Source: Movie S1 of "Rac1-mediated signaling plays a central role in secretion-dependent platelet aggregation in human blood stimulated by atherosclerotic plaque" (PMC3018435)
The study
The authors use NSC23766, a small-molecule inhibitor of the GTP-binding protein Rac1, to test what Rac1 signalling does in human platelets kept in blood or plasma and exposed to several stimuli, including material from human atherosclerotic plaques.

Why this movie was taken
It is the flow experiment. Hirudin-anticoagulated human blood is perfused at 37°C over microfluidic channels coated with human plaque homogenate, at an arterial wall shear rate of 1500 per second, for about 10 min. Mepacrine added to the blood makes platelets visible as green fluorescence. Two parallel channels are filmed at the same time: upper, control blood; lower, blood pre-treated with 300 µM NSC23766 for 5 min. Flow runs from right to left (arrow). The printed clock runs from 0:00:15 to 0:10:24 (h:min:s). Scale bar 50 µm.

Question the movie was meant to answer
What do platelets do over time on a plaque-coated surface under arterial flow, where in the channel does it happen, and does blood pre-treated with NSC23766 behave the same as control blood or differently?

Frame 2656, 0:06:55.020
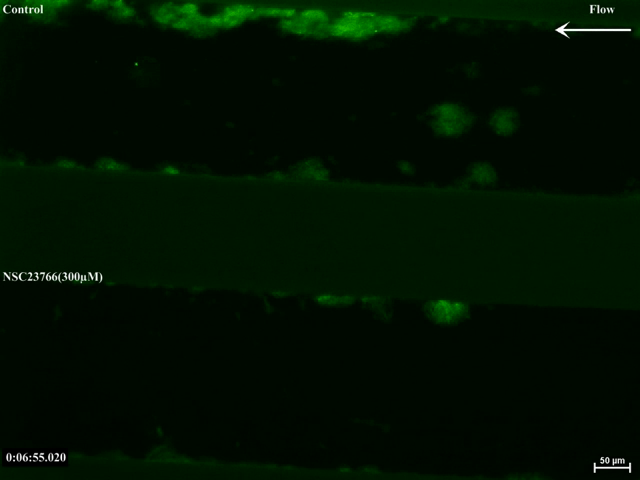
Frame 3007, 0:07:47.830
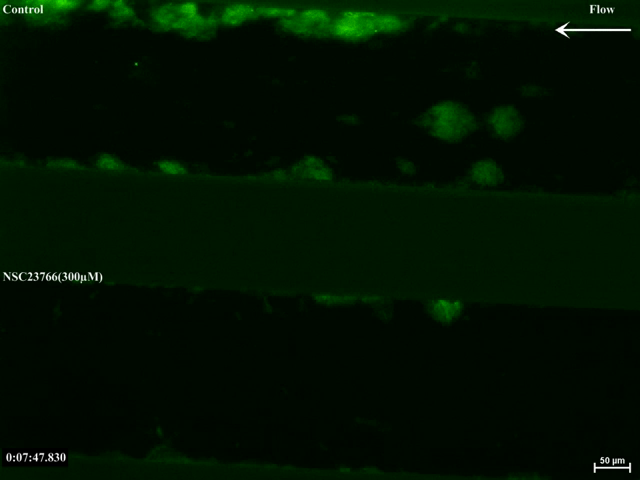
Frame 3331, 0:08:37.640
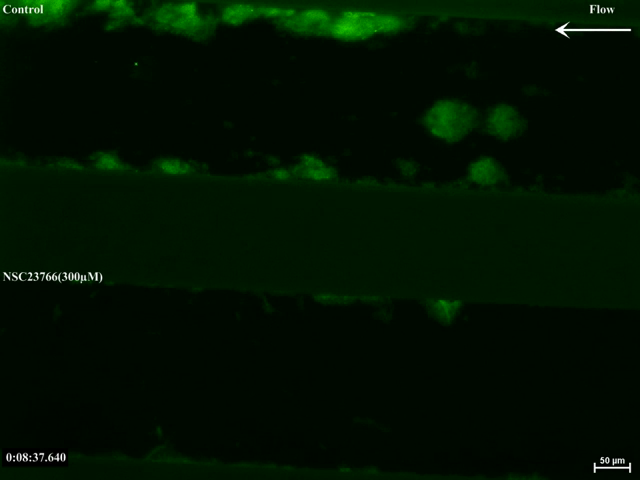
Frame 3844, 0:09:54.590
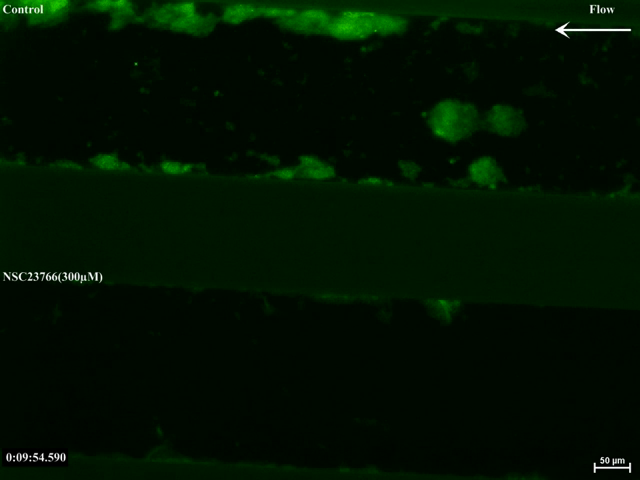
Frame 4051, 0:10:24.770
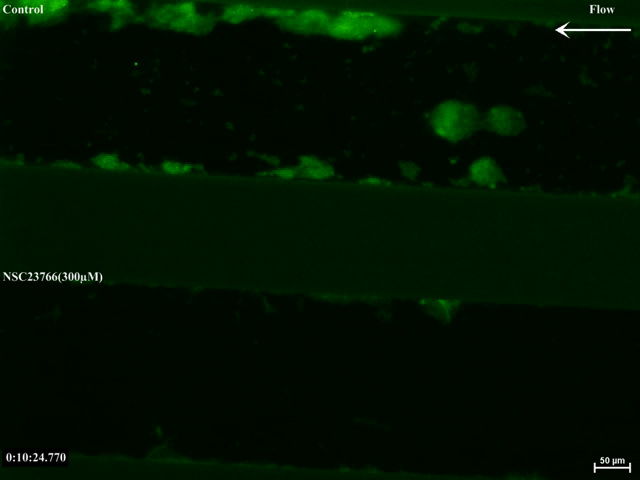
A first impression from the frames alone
Rac1-inhibited platelets build an aggregate as wide as a control one, then retreat to the fibre. Seen: the treated aggregate widens to about 60 µm by roughly 6:37. It then narrows, its fibre shows again, and by 9:54 only a wedge around the fibre remains. The neighbouring strip and the opposite-wall deposit thin as well, while control floor and inner-wall aggregates gain signal. Known: Rac1 acts downstream of GPVI and supports secretion and actin remodelling, and Syk inhibition has been reported to make preformed aggregates on plaque shed platelets (PMC8745592). Inference: treated platelets can form platelet-platelet bonds but may not keep them under 1500 per second, so Rac1 could support retention as well as initiation. A simple 'less thrombus' reading would miss this. Dye release, contraction, local defocus and off-target effects at 300 µM remain alternatives.

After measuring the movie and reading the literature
Drug-treated platelet clump grows, then mostly dwindles away
In one channel of blood treated with a Rac1-blocking drug, a single large platelet clump on a plaque fibre grew for over six minutes and then lost about three quarters of its fluorescence, while most control deposits ended near their brightest, although many of those also dimmed for a time partway through.

Platelets that catch on a plaque fibre under arterial flow must then hold each other, largely through released ADP and sustained integrin signalling. The first reader saw one aggregate, in blood treated with NSC23766, grow on a fibre and then retreat. That is there.

Several limits come first. There is one movie, one treated channel and one large treated aggregate. No platelet was seen leaving, and no membrane label, focus series, flow measurement or delayed drug addition exists. Shrinkage is not confined to treated blood: a drop of 40% or more occurs in 11 of 25 treated and 21 of 55 control regions. One control wall aggregate lost 58% and then recovered to 79% of its peak. Ten of 12 treated inner-wall regions peak within one 40-second window, so a shared change in flow or optics is possible. A static bright spot lost sharpness before 360 s, though it was steady afterwards.

What is seen: the treated aggregate reached 823 µm² and 55-56 µm width at 393 s, similar to one control floor object, and ended at 202 µm² and 25 µm. Its signal fell to 22% of peak. Loss ran from outside in, with 47% left on the fibre and 12% beyond 21 µm; the upstream flank kept 4%. Views show the fibre again inside a wedge. Static plaque features nearby kept their brightness.

What differs between channels is the ending: 41 of 55 control regions finished at 80% of peak or more, against 6 of 25 treated. These regions are pieces of fewer deposits, and some late control gain may be focus.

The best reading is loss of outer platelets with too little renewal. A Rac1 role in retention cannot be told from this movie, because the drug was present from the start and could weaken build-up, renewal or holding, or act off target.

The paper reports only 10-minute coverage, 72% lower in five experiments. Its Figure 4A is this field at 0:10:00.6, after the retreat; I found no time course in the text or supplements I read. The nearest paper I opened shows that blocking P2Y12 makes thrombi on plaque smaller and shed more emboli; another shows breakdown of preformed thrombi after Syk or P2Y12 inhibition. NSC23766 also blunts ADP responses. Rac1 and aggregate stability under flow are already linked in mouse knock-outs, known to me only through a citing paper. What remains new is a single unplotted time course.

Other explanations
1) Ordinary turnover, or a shared or local change in flow or platelet supply near 360-430 s, without a Rac1 retention role (about 28%). For: control drops in 21 of 55 regions, treated peaks clustered (10 of 12), control inner-wall recovery starting at about the same time. Against: a few new treated-side marks at 396-410 s weakly suggest supply continued. Flow could not be measured; the single-frame-spot count failed its negative control.
2) Dye loss (granule release) or bleaching without cell loss (about 10%). For: mepacrine is a granule dye. Against: the outline narrows, the drug suppresses secretion, most control regions stay bright under the same light. Bleaching of unreplenished platelets is not excluded.
3) Focus or optics (about 7%). For: sharpness of a static spot fell between 100 and 360 s, a brief dip at 380 s lies at the peak, and control edge slope rises late (0.43 at 520 s to 0.55 at 620 s), so some late control gain may be focus. Against: treated sharpness is steady after 400 s, when the decline happens.
4) Contraction (about 5%). Against: the core dims (73.7 to 34.2) and total signal falls 78%.
Off-target action at 300 µM applies to any drug reading and is untested.

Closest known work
Nearest that I opened: PMC2853564 (passages). P2Y12 blockade or deficiency on collagen or plaque gives smaller thrombi and more embolisation in mouse and human blood at arterial shear. Same: plaque, flow, reduced and unstable thrombi. Differs: ADP receptor not Rac1, shear up to 1000/s. It also describes a slow decline of control thrombus fluorescence in mice, put down to contraction.
PMC8745592 (passages): Syk inhibitor or ticagrelor perfused over preformed thrombi on plaque or collagen at 1000/s breaks them down. Differs: drug added after formation, other targets.
PMC8998833 (passages): Rac inhibitor EHT1864 in human platelets; states that Rac1-/- mouse platelets need Rac1 for aggregate stability, citing McCarty et al. 2005 ('Rac1 Is Essential for Platelet Lamellipodia Formation and Aggregate Stability under Flow'), and lists a 2015 paper on off-target effects of NSC23766 and EHT1864. Neither of those two was opened (PMC1395485, tried for McCarty, is not in the open collection), so they are leads by title and citation.
PMC10886774 (passages): says the lamellipodium is not needed for stable thrombus formation, which speaks against a lamellipodial mechanism.
PMC3018435: source, end-point only.
Left as new: only the time course on one plaque fibre in one NSC23766 channel.

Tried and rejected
'Shrinkage marks the treated channel': rejected, 11 of 25 treated and 21 of 55 control regions drop by 40% or more. 'The strip peaks 100 s earlier, so no shared cause' (my own earlier argument): withdrawn, peak time runs from about 250 to 385 s depending on the measure. 'Focus constant throughout': withdrawn; drift before 360 s, steady after 400 s. 'All treated deposits retreat': rejected, 6 of 25 end at 0.8 of peak or more. Spot count for supply or emboli: failed its negative control. High-pass texture as focus measure: confounded by growth.

